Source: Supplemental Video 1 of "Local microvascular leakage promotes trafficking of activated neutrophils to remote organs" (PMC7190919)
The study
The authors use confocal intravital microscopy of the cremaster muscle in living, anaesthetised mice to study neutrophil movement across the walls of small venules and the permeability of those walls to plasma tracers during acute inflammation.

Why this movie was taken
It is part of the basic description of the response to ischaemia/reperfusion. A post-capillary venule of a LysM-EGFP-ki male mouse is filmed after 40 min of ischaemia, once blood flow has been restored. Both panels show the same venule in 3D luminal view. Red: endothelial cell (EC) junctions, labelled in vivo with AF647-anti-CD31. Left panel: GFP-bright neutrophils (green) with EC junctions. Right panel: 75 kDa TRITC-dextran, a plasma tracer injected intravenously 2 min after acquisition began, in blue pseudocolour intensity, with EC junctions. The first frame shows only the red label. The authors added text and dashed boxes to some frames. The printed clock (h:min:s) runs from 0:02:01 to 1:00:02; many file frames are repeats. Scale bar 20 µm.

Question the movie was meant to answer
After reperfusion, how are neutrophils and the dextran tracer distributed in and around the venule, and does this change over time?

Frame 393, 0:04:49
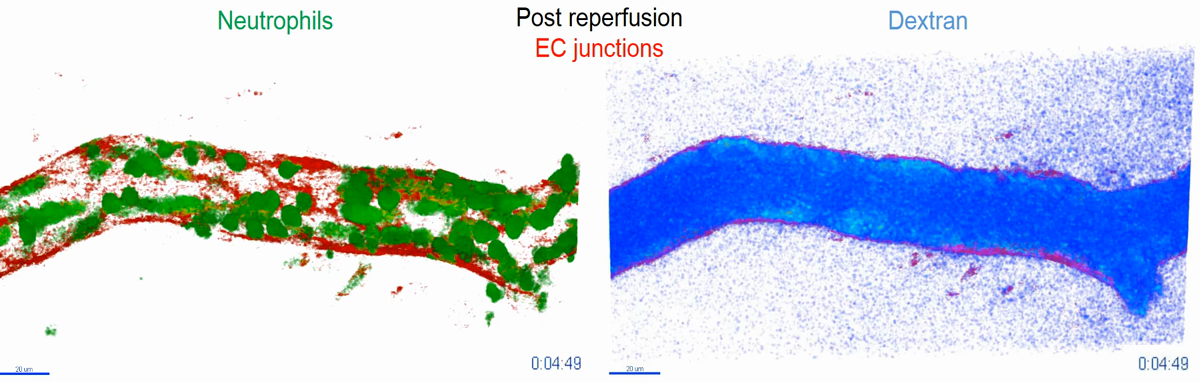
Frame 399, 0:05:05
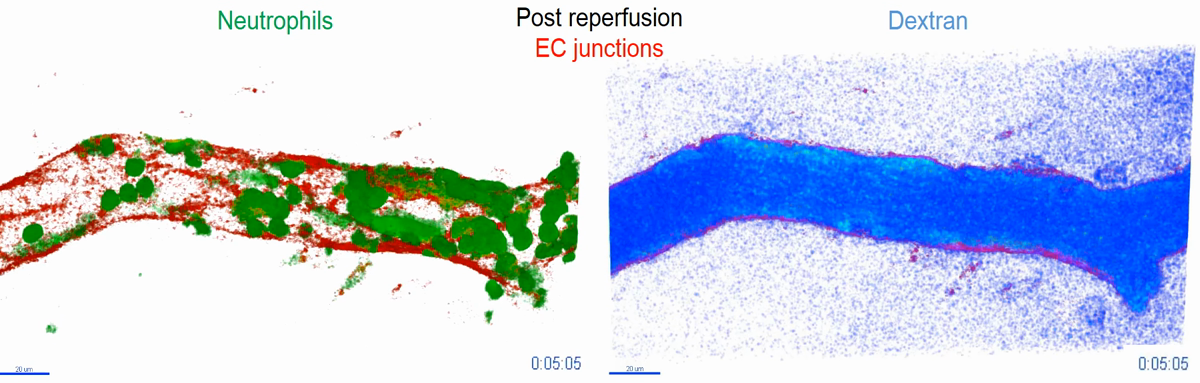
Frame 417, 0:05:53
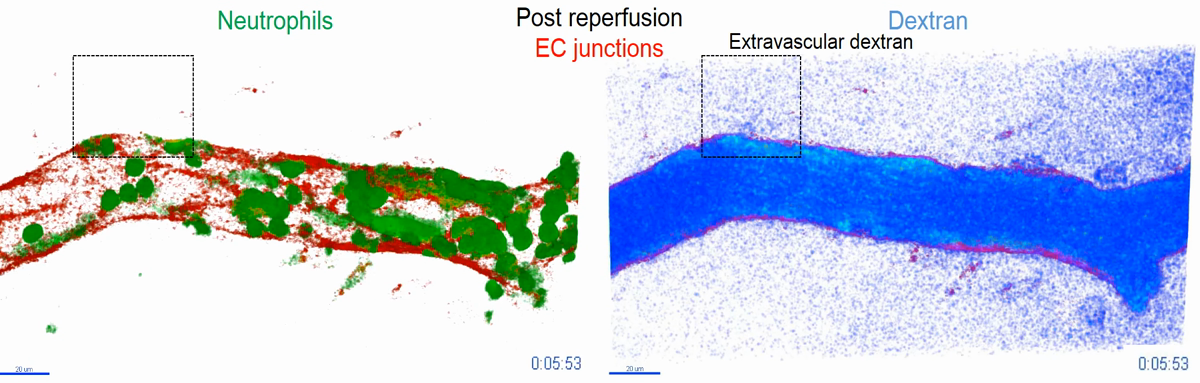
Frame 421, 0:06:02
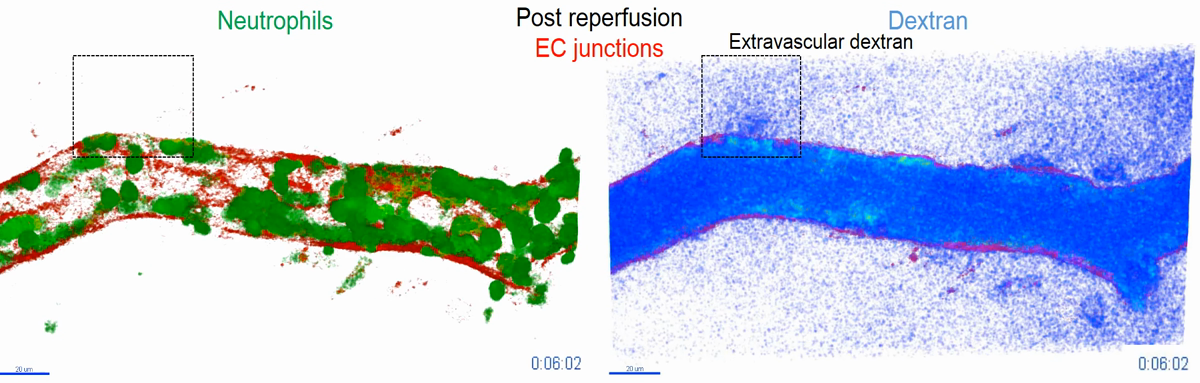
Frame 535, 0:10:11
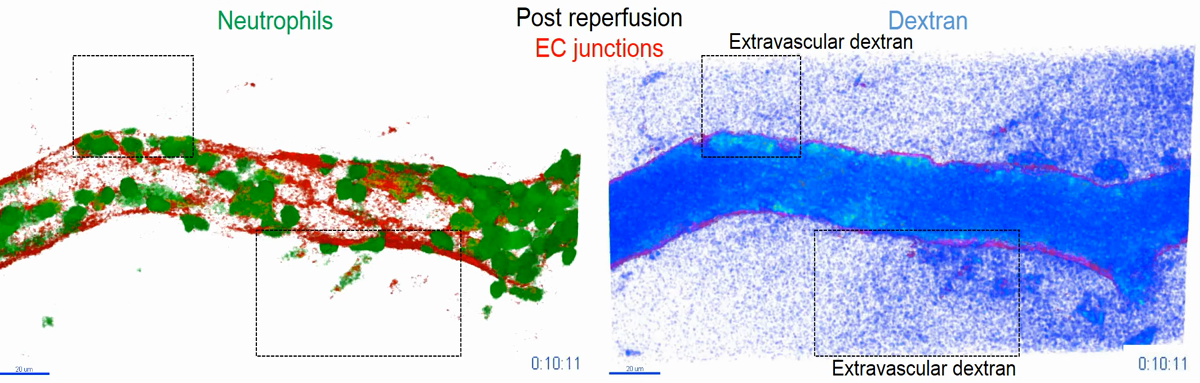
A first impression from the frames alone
Leakage comes as short local pulses at different sites in sequence, not one barrier failure. Seen: dextran haze at the bend starts at 0:05:05, grows at 0:06:02 and is much weaker at 0:07:04. A second haze then builds on the opposite wall, strongest near 0:09:02, and thins by 0:10:11. The lumen stays filled throughout. Known: 75 kDa dextran spreads over 10 µm within about a minute, so lasting haze needs continuing supply. Inference: single junctions, or small groups of them, open for one to a few minutes and reseal while neighbours stay tight. The order could reflect a signal passing along the endothelium or independent random openings. Two events cannot tell these apart.

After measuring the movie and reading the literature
Reperfused vein: brief local leak beside lasting leakage
In one small vein whose blood flow had been restored, dye haze surged and fell within about one to three minutes at one spot, then did so more broadly on the opposite wall beside an area already leaking, while the right-hand end stayed hazy much longer.

Two tests the claim needs cannot be run: a second reperfused venule with dextran (Video 3 has none; Video 2's was removed) and direct sight of the junctions opening. What follows is 2 events in 1 venule, sampled about once a minute.

Both hazes are real. With dextran-loaded cells masked, the bend goes 0.07, 0.14, 0.32, 0.21, 0.18 from 4:01 to 8:06, while wall on either side rises slowly. The lower wall goes 0.18, 0.29, 0.41, 0.29, 0.26 from 7:04 to 11:08. Both exceed later scatter about nine-fold or more, and the same pulses appear at other thresholds. Lumen colour is steady and drift small; neighbouring regions change in opposite directions, so this is no display effect.

Several measurements cut against the tidy reading. The bend never returns to baseline; it is a spike on a rising background and stays above half its peak for over twenty volumes. The lower haze is not cleanly separate: near the wall it is a shoulder of the hazy right-hand stretch, part of which rises and falls with it. A larger haze at the upper right starts by 3:03 and is still 0.41 at 15 min, and the bend holds only a tenth of the extravascular haze at 6:02. So 1 of 2 events is a clear local pulse, beside 1 sustained site.

That outflow itself rose and fell is an inference. This tracer spreads quickly, so a sudden drop suggests less supply, but changed clearance remains possible. Hazy stretches are 30 um or longer, so single junctions are not resolved, and 2 events say nothing about a travelling signal.

Nor can neutrophils be excluded. GFP lies just outside the bend wall about 15 um from the haze during the spike and grows below the lower wall before and during that leak; at the bend a cell also emerges afterwards.

In 2 of 2 histamine movies with dextran, leakage starts in patches and then spreads and lasts.

The authors already box these two places as 'rapid and localised' leakage. Figure 1 shows 2, 9 and 60 min and averaged curves, omitting the 6 min spike; Supplemental Figure 3 shows only chemokine levels. The nearest paper, PMC5976979, calls cremaster leakage under fMLP local, transient and recurring. What is left is a further case under reperfusion, with two places peaking three minutes apart. Faster, unsmoothed imaging of several venules would be needed to time the openings.

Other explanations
1) Constant leak with changing clearance or interstitial flow. For: only haze is measured; the bend stays raised after the spike. Against: local spike next to the wall while neighbours rise slowly. About 15-20%.
2) Lower event is the right-hand leak spreading left. For: near-wall shoulder and x 948 rising and falling too. Against: in the band farther from the wall there is a local high at x 868-888 (0.31/0.29 against 0.19 at 928 at 8:06; that dip may come from cell masking). About 45%.
3) Focus, movement, out-of-plane vessel. For: drift, z unchecked. Against: z-stack rendering, small shift, haze contiguous with the wall. About 7%.
4) Display or plasma tracer change: opposite local changes, steady lumen. Under 3%.
5) Leak tied to neutrophil crossing. My earlier 'no crossing before the bend leak' is not secure: GFP just outside the bend wall at x 708-728 is 10 px at 5:05, 57 at 6:02, 50 at 7:04, 2 at 8:06, during the spike and about 15 um from its centre; at x 728-748 it is 0 until 29 at 8:06 and 111 at 11:08, after it. Below the lower wall at x 968-988 it grows from 49 (5:05) to 258 (8:06), before and during that leak. Counts include cell rims and fixed debris. Cause cannot be judged from 2 events.
6) Signal along the endothelium or independent openings: untestable with 2 events.

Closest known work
PMC5976979 (opened), nearest: two-photon imaging of mouse cremaster venules, 70 kDa dextran, LysM-GFP, fMLP; leakage is 'a transient and local event', spreads until undetectable, recurs at one site after 5 min. Same: tissue, tracer size, local brief leaks. What is left as new: reperfusion as stimulus, and a second event on the opposite wall three minutes later, in 1 venule.
PMC6048163 (opened at keyword passages): VEGFA in ear skin, leakage timed site by site with lag; other tissue and agonist.
PMC4737874 (opened at keyword passages): cites leak sites often differing from leukocyte sites; does not time bursts in the passages read.
PMC7190919 (source): localised rapid leakage, boxed.

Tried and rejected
Global display or lumen change: rejected. Dependence on one threshold: rejected. More bursts over the hour: none convincing after 11 min; 57:10 steps judged shift/tile-edge effects. Clean separation of the lower event: not shown. A neutrophil-free leak: withdrawn, GFP lies outside the wall near both sites. Bursts in Videos 4 and 5: sustained spread instead; large one-volume scores viewed there were motion, clipping or onset. Reperfusion repeat in Video 3: no dextran. Unmasked regions overstate lasting haze because perivascular cells take up dextran.

